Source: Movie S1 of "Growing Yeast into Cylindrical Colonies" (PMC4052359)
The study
The authors block the pores of a filter membrane with printed PDMS (silicone) except in chosen areas, lay it on nutrient agar and seed budding yeast (Saccharomyces cerevisiae) on the areas left porous. They use this to study how the place where nutrients are delivered, and their amount, affect colony growth.

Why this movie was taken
It is the basic long time-lapse of one colony on a patterned Isopore membrane with a single porous disk 1.5 mm in diameter, on 2% glucose medium at 30°C. The strain is a haploid, prototrophic BUD4 derivative of W303. The plate was kept upside down so that gravity would not deform the colony, and had no lid during long filming. The view is a single grey-scale camera image of the whole colony; no fluorescent marker is mentioned for this movie. The printed clock is in hours and filming lasts over two weeks; the frame interval is not stated. Scale bar 1 mm. The file opens with a title card carrying a strip of stills, which is not part of the time-lapse.

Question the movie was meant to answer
How do the size and shape of a yeast colony change over time when nutrients reach it only through a small disk?

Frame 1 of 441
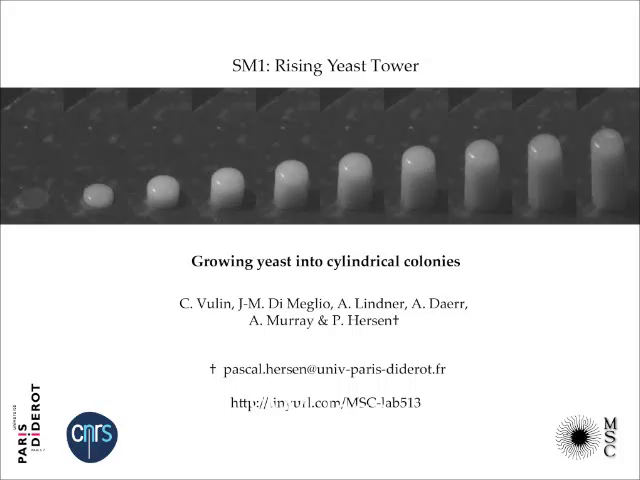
A budding yeast colony is a packed mass of non-motile cells that enlarges only as its members take up glucose and other nutrients, bud, and push their neighbours aside. On ordinary agar the food lies under the whole colony and beyond its rim, so colonies typically spread sideways while thickening more slowly. Here printed silicone seals the membrane except for one 1.5 mm porous disk, so every cell depends on glucose diffusing up through that patch. Cells near the base should feed first and deplete what reaches those above, while oxygen enters from the exposed surface. Any cell pushed past the edge of the disk sits over a sealed membrane with little to eat. The experiment asks what size and shape the colony takes when its food supply has a fixed footprint.

The colony's starting state cannot be read yet, because this frame is a title card. Its preview stills, which carry no times, run from a faint flat patch to a dome and then a round-capped column that gains height with little widening. That suggests growth confined to the fed footprint and directed away from the membrane. Probably, dividing cells near the base lift older ones, but outlines alone cannot show where division occurs.

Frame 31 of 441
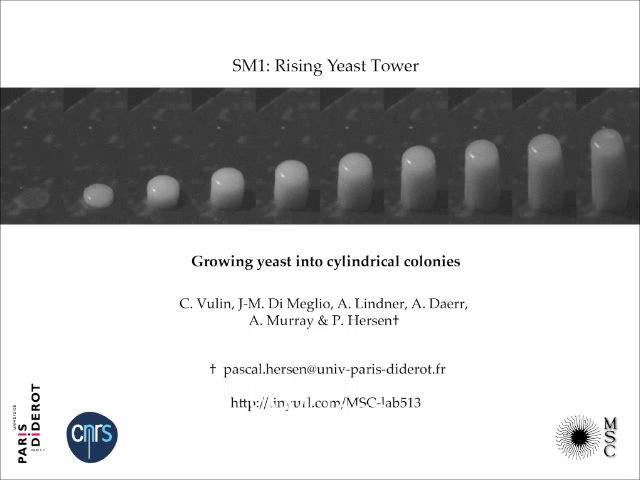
The colony has not yet been shown growing: the title card is still up and its stills are unchanged, so this interval says nothing about the yeast's growth rate, and the card's duration is not colony time.

One detail in the stills sharpens what to look for. The colony gains most of its width by the early dome stage, then keeps nearly the same width while its height rises in similar, slightly shrinking steps. If the stills are evenly spaced in time, which the card does not say, the colony adds biomass at a roughly steady rate instead of exponentially. That would fit a supply-limited colony, in which a fixed disk feeds only a limited layer of dividing cells however tall the stack becomes. The timed movie must test this.

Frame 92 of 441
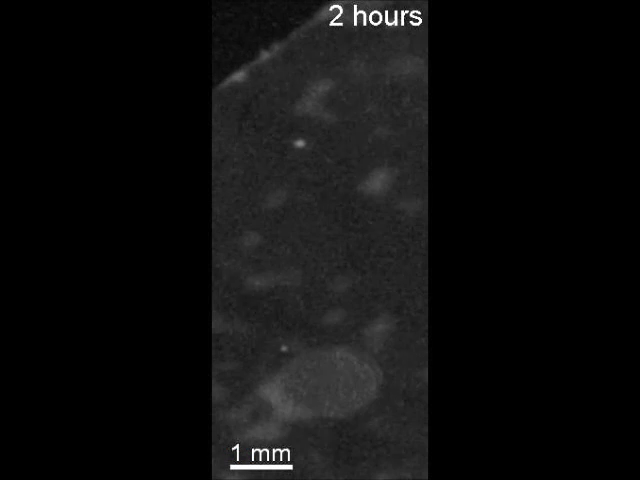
The timed record begins at 2 hours with the yeast still too few to form a visible mound. The fed area is a faint, flat patch with no raised edge or shadow, about 1.7 mm across by the scale bar, close to the nominal 1.5 mm disk, and its oval outline fits a circle viewed obliquely. The patch may be mostly the porous membrane itself or its moisture, with a sparse seeded layer on top, so its outline cannot be taken as the colony edge.

In rich glucose medium at 30°C, budding yeast typically double in about 90 minutes, so two hours allows little more than recovery from seeding and perhaps one division. While the layer stays thin, glucose and oxygen should reach every cell, and growth should be close to exponential. Depletion would matter only once the cells pile up. This frame therefore provides a nearly flat baseline, but no growth rate yet.

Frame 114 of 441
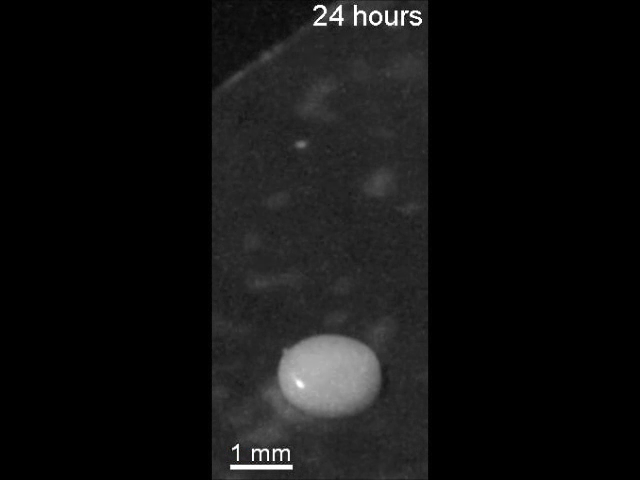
The yeast have multiplied from a sparse layer into a thick colony that covers the porous disk and is now growing away from the membrane. Through 6 hours the patch barely changes. From 7 hours separate bright flecks appear, and by 10 hours they give way to one continuous glint, so patchy clumps or wet spots have probably merged into a single smooth layer. By 11 hours a raised film is visible inside the patch, and by 13 hours it is a glossy mound with a sharp edge. A crescent of the flat patch lies bare at one side, supporting the earlier suspicion that the patch was mostly membrane; the colony has nearly covered it by 17 hours.

Width then rises only from about 1.5 to 1.6 mm, while the near base edge stays put and the far outline keeps advancing, as expected of a dome gaining height. Cells at the rim have probably met the sealed membrane, so new cells push outward from it. The brightening reflects a thicker, more scattering layer and slows after about 17 hours, so it cannot give cell number. The rounded surface suggests cohesion or surface tension shaping the cap.

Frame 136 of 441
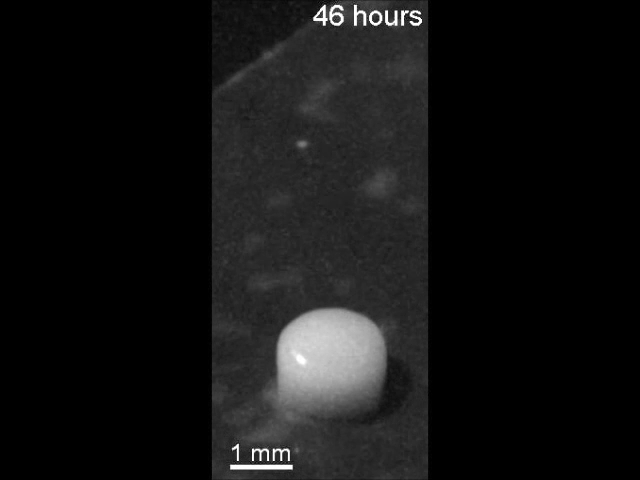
The yeast are now turning their dome into a short, round-capped column, because new cells are mainly accommodated away from the membrane over the fed disk. Between 24 and 46 hours the colony widens only from about 1.6 to 1.7 mm. Its top advances about 0.43 mm in this oblique view, which understates true height, and steep side walls and a lengthening shadow appear.

The advance slows within the interval, from about 0.024 to 0.017 mm per hour. This need not mean that fewer cells are born. A shallow dome on a fixed base needs little volume to raise its peak, while a column must lift its whole cross-section, so the peak slows as the dome fills out even if volume gain is constant. That fits the earlier supply-limited reading. If every cell still doubled in 90 minutes, 22 hours would allow some 14 doublings, far beyond this enlargement, so most cells must be dividing slowly or not at all.

The cap keeps its rounded form, as expected if fed cells near the base lift it. Respiratory growth on fermentation products nearer the surface remains possible, because the smooth surface offers no landmarks for locating division.

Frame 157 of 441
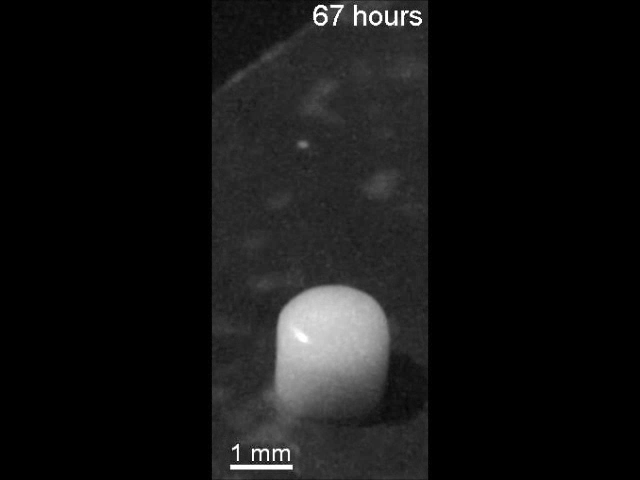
The colony keeps lengthening into a column, now at an almost unchanged pace, so its gain is not scaling with its growing mass. From 46 to 67 hours the top advances about 0.37 mm in projection, in even steps of about 0.017 mm per hour. The slowing seen while the dome filled out has therefore ended, as expected if that was mainly a change of shape. The average cell's contribution must be falling, which fits a layer of roughly fixed thickness using most of the glucose while a growing stack of poorly fed cells sits above it.

The walls widen only slightly, to about 1.75 mm, perhaps through slow growth or outward pressure. If growth occurred over the whole air-exposed surface, the lengthening sides should speed up enlargement. The steady rise argues modestly against that, though growth confined to the cap would also fit. The cap keeps nearly the same curvature as it moves, consistent with lifting from below. The agar's supply shows no clear sign of decline yet.

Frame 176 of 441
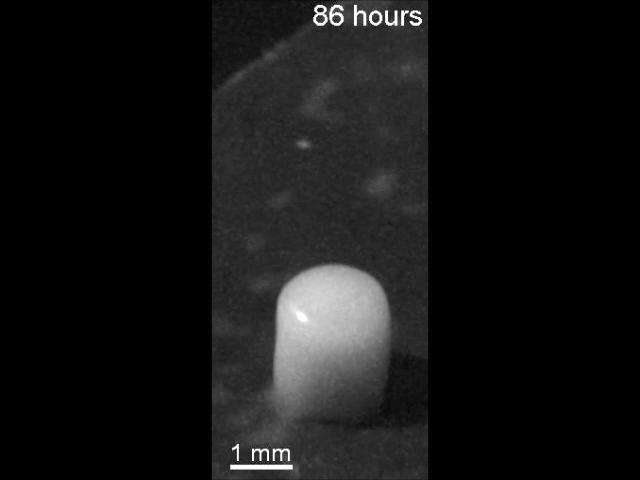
The colony is still adding length at the same pace, so its dividing population has probably stayed constant in size while the stack above it grows. From 67 to 86 hours the top advances about 0.33 mm in projection, again about 0.017 mm per hour, and the width is about 1.8 mm.

This steadiness weakens the cap-growth alternative I left open. Glucose reaching the cap must diffuse up through an ever longer stack, so cap growth fed this way should slow. The stack has lengthened by about 0.7 mm since 46 hours with hardly any change of pace, which favours a proliferating layer near the porous disk, lifting the cells above it.

The agar could sustain such a constant rate. In diffusion theory, a small disk drawing on a deep reservoir soon settles to a nearly steady uptake, because nutrients converge from below and from the sides. Whether that flux or the cells' own uptake sets the pace cannot be told here.

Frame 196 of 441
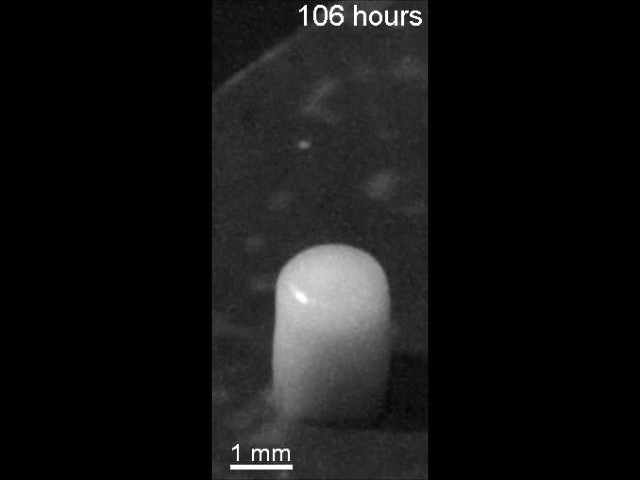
The colony is still lengthening away from the membrane, perhaps slightly more slowly than before. From 86 to 106 hours its tip advances about 0.32 mm in projection, or 0.016 mm per hour against 0.017 earlier. The difference is small, and the steps within the interval are even, so there is no abrupt change in supply. The new material near the base is also slightly broader than the older column, so the volume added per hour may not have fallen at all. If a true slowing sets in, likely causes include glucose depletion in the agar, drying of the unlidded plate or accumulating waste products.

Width is about 1.8 mm and the cap keeps its shape, so new cells still add almost only length. Because the plate is inverted, the "upward" growth and "lifting" in my earlier notes mean displacement away from the membrane, and the column actually hangs. It shows no neck or sag, so the cells cohere well enough to carry its weight. The darkening flank probably reflects lighting on a taller body, not a visible zone of starved cells.

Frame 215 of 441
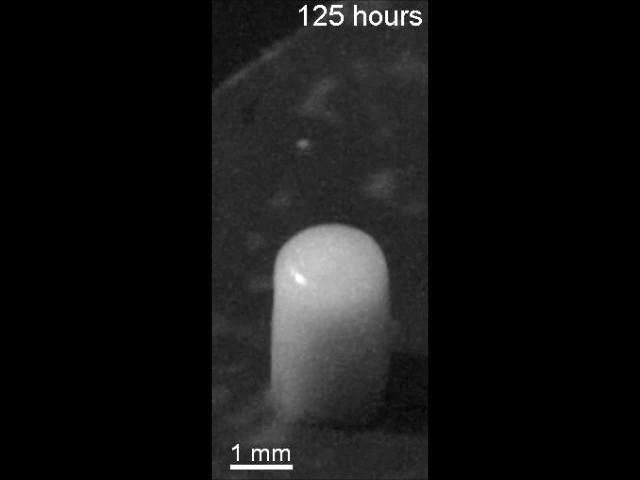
The colony lengthens at the same pace as in the previous interval, so the fed disk still supports about as much new growth as it did days ago. Its tip advances about 0.31 mm in projection over 19 hours, or 0.016 mm per hour in even steps, marginally below the 0.017 of 46 to 86 hours. The body near the base has meanwhile broadened to about 1.85 mm. Advance multiplied by that cross-section, assuming a round column, has changed by only a few percent since 46 hours, so the cells are still producing volume at a constant rate.

This rate gives a sense of scale. If cells near the membrane doubled every 90 minutes, a layer only about 40 µm thick, roughly ten cells deep, could drive the whole advance; the true figure is perhaps a third higher because the view foreshortens the column. For comparison, yeast monolayers fed 2% glucose directly from one edge advance at about 94 µm per hour, equivalent to some 140 µm of fully growing cells (PMC6624017). Slower division here would need a thicker layer, but either could be small beside a millimetres-long stack of mostly non-growing cells. The outline cannot show the layer directly.

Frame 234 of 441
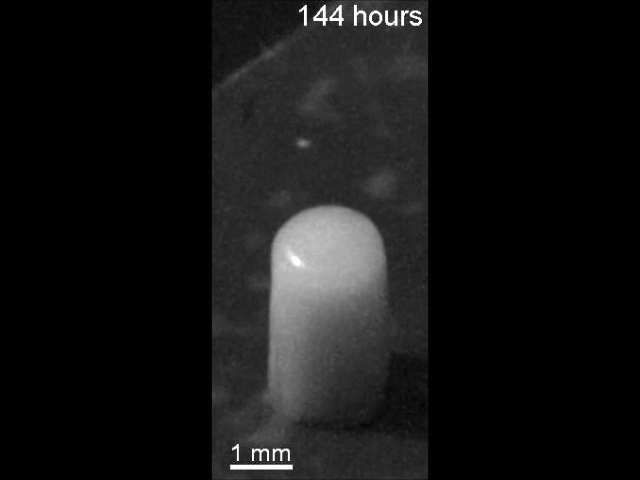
The colony is still converting nutrients from the fed disk into length, and its dividing population remains roughly constant. The tip advances about 0.30 mm in projection over 19 hours, near 0.015 mm per hour in even steps. That continues a very gradual slowing from 0.017, but the column near the base keeps broadening, so the volume gained per hour has hardly fallen. Since 24 hours, the tip has gained about 2 mm at an average of 0.017 mm per hour.

A rough budget suggests why supply holds. That length represents perhaps 6 µl of packed cells, somewhat more after foreshortening. At typical yeast yields, making them should cost around 3 to 15 mg of glucose, only a few percent of the roughly 400 mg in an ordinary 20 ml plate. Local depletion near the disk is still likely.

The cap has shifted sideways by about 0.05 mm, a possible slight tilt. Uneven growth across the disk or slow creep of the packed cells could cause it, but the shift is barely measurable.

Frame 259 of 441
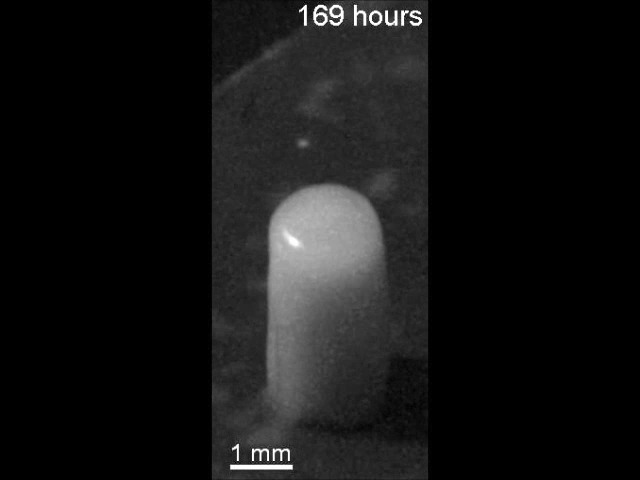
The colony is still growing almost only in length, but the fed disk now adds biomass more slowly. The tip gains about 0.34 mm in projection over 25 hours, near 0.013 mm per hour in even steps, against an average of 0.017 so far. Until 144 hours the broadening base made up for the slightly slower advance. It no longer does: the volume added per hour, estimated from advance and width, drops by about a tenth.

A gradual decline without a jolt would fit nutrients becoming harder to draw in. My deep-reservoir argument was too generous, because the agar is a thin sheet: once depletion reaches its floor, supply comes mainly from the sides and should fall slowly. Drying of the unlidded plate, waste build-up or upkeep of the growing cell mass could contribute.

The cap moves sideways by about another 0.05 mm, in the same direction as before, so the column is probably starting to lean. The base is widening on that same side only, by about 0.13 mm since 67 hours, while its opposite edge stays fixed, so cells may be spreading past the disk there. Leaning along the line of sight could also mimic some slowing.

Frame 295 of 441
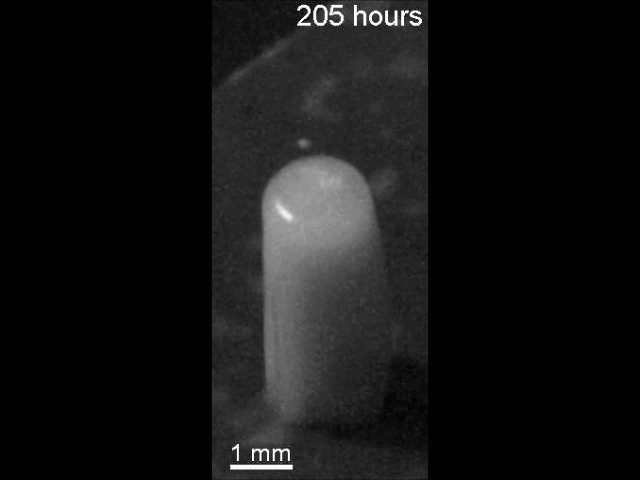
The colony is still lengthening from its fed disk, but the gradual slowdown now looks real. The tip gains about 0.43 mm in projection over 36 hours, near 0.012 mm per hour, a further drop from 0.013. Supply to the dividing cells is probably tapering as glucose is drawn from farther across the agar, though drying or waste could also contribute.

The column leans further: its cap shifts sideways by about 0.13 mm. Allowing for this visible tilt barely raises the rate, but leaning along the line of sight could still hide some growth. 

The cap is now about 1.73 mm wide, while the body behind it approaches 2 mm. If cells move outward from the base, the cap holds the oldest material, so this taper may record a slowly widening growth zone, which fits the base's continued creep on the leaning side; shrinkage of a drying cap would look similar.

In the last few hours, from about 200, a faint glossy patch appears on the formerly matt cap. The surface of these oldest cells is beginning to change, perhaps by wetting or by drying to a smoother skin.

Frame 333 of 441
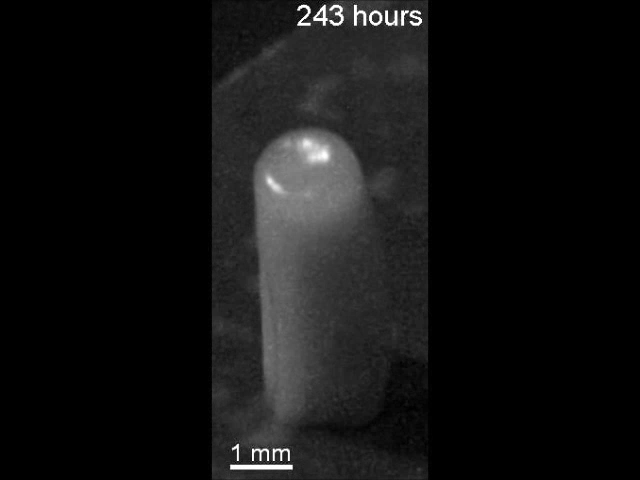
The fed disk keeps adding length to the colony, but the dividing cells are probably getting less each day. The tip gains about 0.43 mm in projection over 38 hours, near 0.011 mm per hour and slower toward the end, against 0.012 before and 0.017 early on. That gradual decline still fits a tapering supply better than an abrupt exhaustion.

The column leans by about another 0.13 mm at the cap. Its base stays fixed on one side and has crept slightly outward on the leaning side. Uneven growth across the disk or slow creep of the hanging mass could each produce this.

The oldest cells, presumed to lie at the cap, change further. The faint glossy patch that began around 205 hours grows steadily brighter and breaks into several glints, and from about 224 to 230 hours an arc outlines a duller area, as if part of the dome were flattening or sinking. Drying could be forming a skin, or fluid from ageing or lysed cells could be wetting the hanging tip. Tilt alone might shift a glint, but it explains the arc less well. The outline stays smooth and the cap is about 1.7 mm wide, so general shrinkage is not evident.

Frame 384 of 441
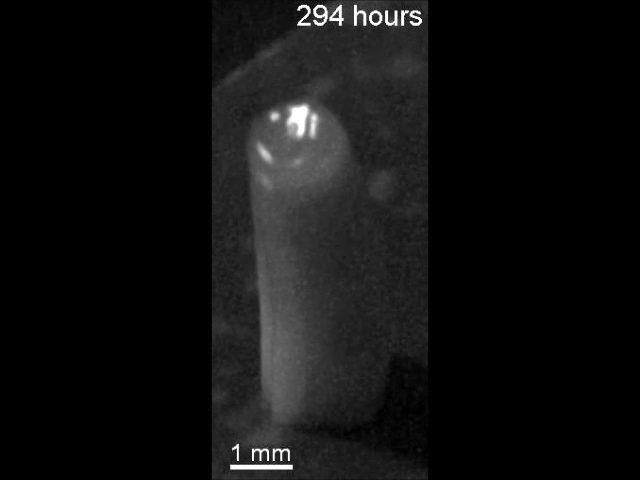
The colony is still lengthening, but more slowly, and its oldest end now appears to be shrinking. The tip gains about 0.43 mm in projection over 51 hours, between 0.008 and 0.009 mm per hour against 0.011 before. The slowdown comes without a clear stop, so some cells are probably still dividing over the disk, with a weakening supply or a drying plate limiting them.

The cap narrows from about 1.7 to 1.6 mm and sets off a shoulder against the wider body, revising my earlier view that shrinkage was not evident. Water or cell loss there would also pull the tip back, so some slowing may reflect contraction instead of fewer births. Loss of cells is not a given: in ordinary giant colonies the upper cells become long-lived and stress-resistant, while starved interior cells lose viability (PMC3736409). Whether that pattern holds in this column is unknown.

The dull area bounded by the arc persists, and its glints sharpen into mirror-like patches, indicating a smoother surface: a drying skin or a fluid film. The cap between glints darkens more than its surroundings do, which would fit less light scattering, though lighting could contribute. The lean increases by roughly another 0.15 mm.

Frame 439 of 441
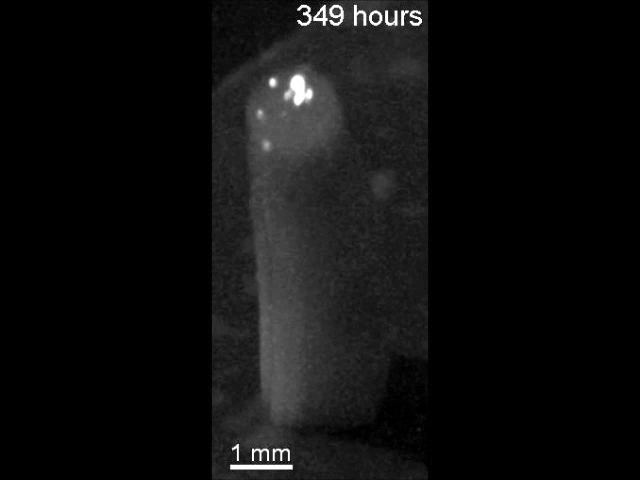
The fed disk is still supporting new growth after two weeks, and its output has stopped falling. The tip gains about 0.5 mm in projection over 55 hours, near 0.009 mm per hour, the same as or marginally above the preceding two days. The earlier drop therefore did not signal imminent exhaustion. A low but steady supply, perhaps glucose arriving from distant agar, would explain it.

The ageing cap narrows again, to about 1.5 mm, while the base remains near 2 mm, which suggests water or cell loss in the oldest cells. The column has almost stopped leaning: the cap's leading flank holds its position, and most of the small remaining sideways shift comes from the cap narrowing on its other side. The arc fades by about 330 hours and the glints shrink to compact spots, so the sunken area has probably rounded out. This modestly favours a fluid film shaped by surface tension over a stiff, drying skin.

Since 24 hours the colony has gained over 4 mm of projected length but only about 0.4 mm of width at the base, mostly on the side toward which it leans. The nutrient footprint probably sets its width, and continuing supply its length.

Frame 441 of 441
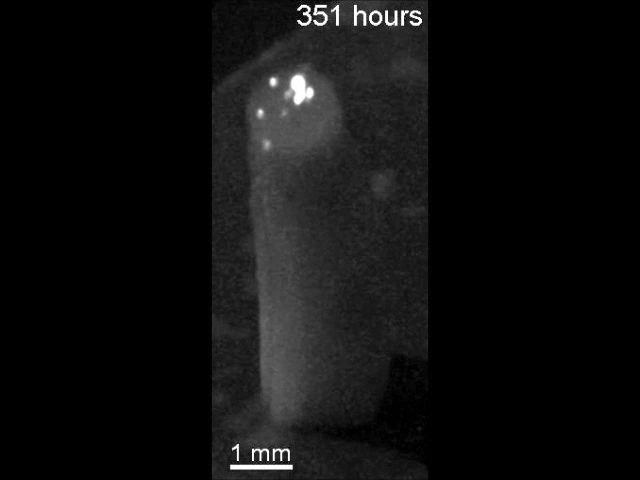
The colony shows no measurable change over these last two hours, as expected if it is still growing slowly: at about 0.009 mm per hour the tip would advance only about 0.02 mm, close to the limit of detection here. The cap keeps its width and lean, and the base stays attached over the fed disk. This interval alone cannot show whether cells are still dividing, but there is no collapse or detachment of the hanging column.

The strongest support for growth near the membrane remains the long advance on a nearly fixed footprint, with volume added at a nearly constant rate from about 46 to 144 hours however tall the stack became. It suggests that the disk sets how many cells can divide, while most of the column is their slow or non-growing descendants. The outline never shows division directly, and the flank offers no surface mark that can be followed reliably from base to cap.

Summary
Budding yeast cells that cannot move become a column here because glucose reaches them only through one small porous disk. At 2 hours the seeded layer is too thin to see as a mound. Bright flecks appear from 7 hours, a raised film by 11 hours and a glossy mound by 13 hours, which nearly covers the disk by 17 hours. From 24 hours nearly all new volume goes into length. The tip slows from about 0.024 to 0.017 mm per hour in projection as the dome fills out into a column by 46 hours, then eases only to 0.015 by 144 hours. Because the column near the base broadens meanwhile, the volume added per hour stays constant within several percent, although the colony's mass keeps rising. Most cells must therefore be dividing slowly or not at all. A fed layer near the membrane, pushing older cells outward, is the likeliest engine, but division itself is never seen. Output then truly falls: the tip advances at 0.013 mm per hour by 169 hours and 0.008 to 0.009 by 294 hours, where it levels off until filming ends at 351 hours. Glucose drawn from farther away, drying and waste are all possible causes. Late on, the column leans, and its presumably oldest end turns glossy and narrows.

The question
The movie answers clearly for shape and for the trend in size. The colony goes from a flat patch to a dome (frame 114, 7–24 hours) to a round-capped column (frame 136, 46 hours). It then lengthens on a nearly fixed footprint at a nearly steady pace (frames 136–234), more slowly (frames 259–384), and finally at a low, steady pace (frame 439). Since 24 hours it gains over 4 mm of projected length but only about 0.4 mm of width at the base, from 1.6 to 2.0 mm, and the cap ends narrower.

It answers only partly for true height and volume, because the view is oblique and the column leans; the oval outline of the disk suggests that true length is roughly a third greater than it appears. One colony on one disk, without an unpatterned control, cannot prove that the footprint sets the width.

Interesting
1. A glossy patch appears on the cap from about 200 to 205 hours and sharpens into mirror-like glints, while the cap narrows from about 1.7 to 1.5 mm by the end. Old cells may be losing water, or lysing and releasing fluid. In ordinary giant colonies, however, upper cells stay stress-resistant while starved interior cells lose viability (PMC3736409). The narrowing is fairly certain, the cause is not. Propidium iodide staining of sectioned caps, and a humidity-controlled repeat, would test this.

2. The column starts to lean by about 125 to 144 hours, its cap ending roughly 0.6 mm to one side, and nearly stops leaning after 294 hours. After about 67 hours the base widens almost only on that side, while the opposite edge stays fixed. Uneven feeding, cells spreading past one edge of the disk, or creep of the hanging mass could explain both. The lean and one-sided widening are clear, their cause unknown. Rotating plates, changing their orientation, filming from two sides and checking the printed edge would separate these.

3. Output falls after 144 hours, although my rough budget suggests that the plate's total glucose is far from spent, and then levels off. Local depletion seems likeliest, with moderate to low confidence, since cap shrinkage and lean also affect tip position. Thicker agar, different glucose levels, or moving an old column to fresh agar would test it, with a pulse-labelled dividing layer showing whether births recover.

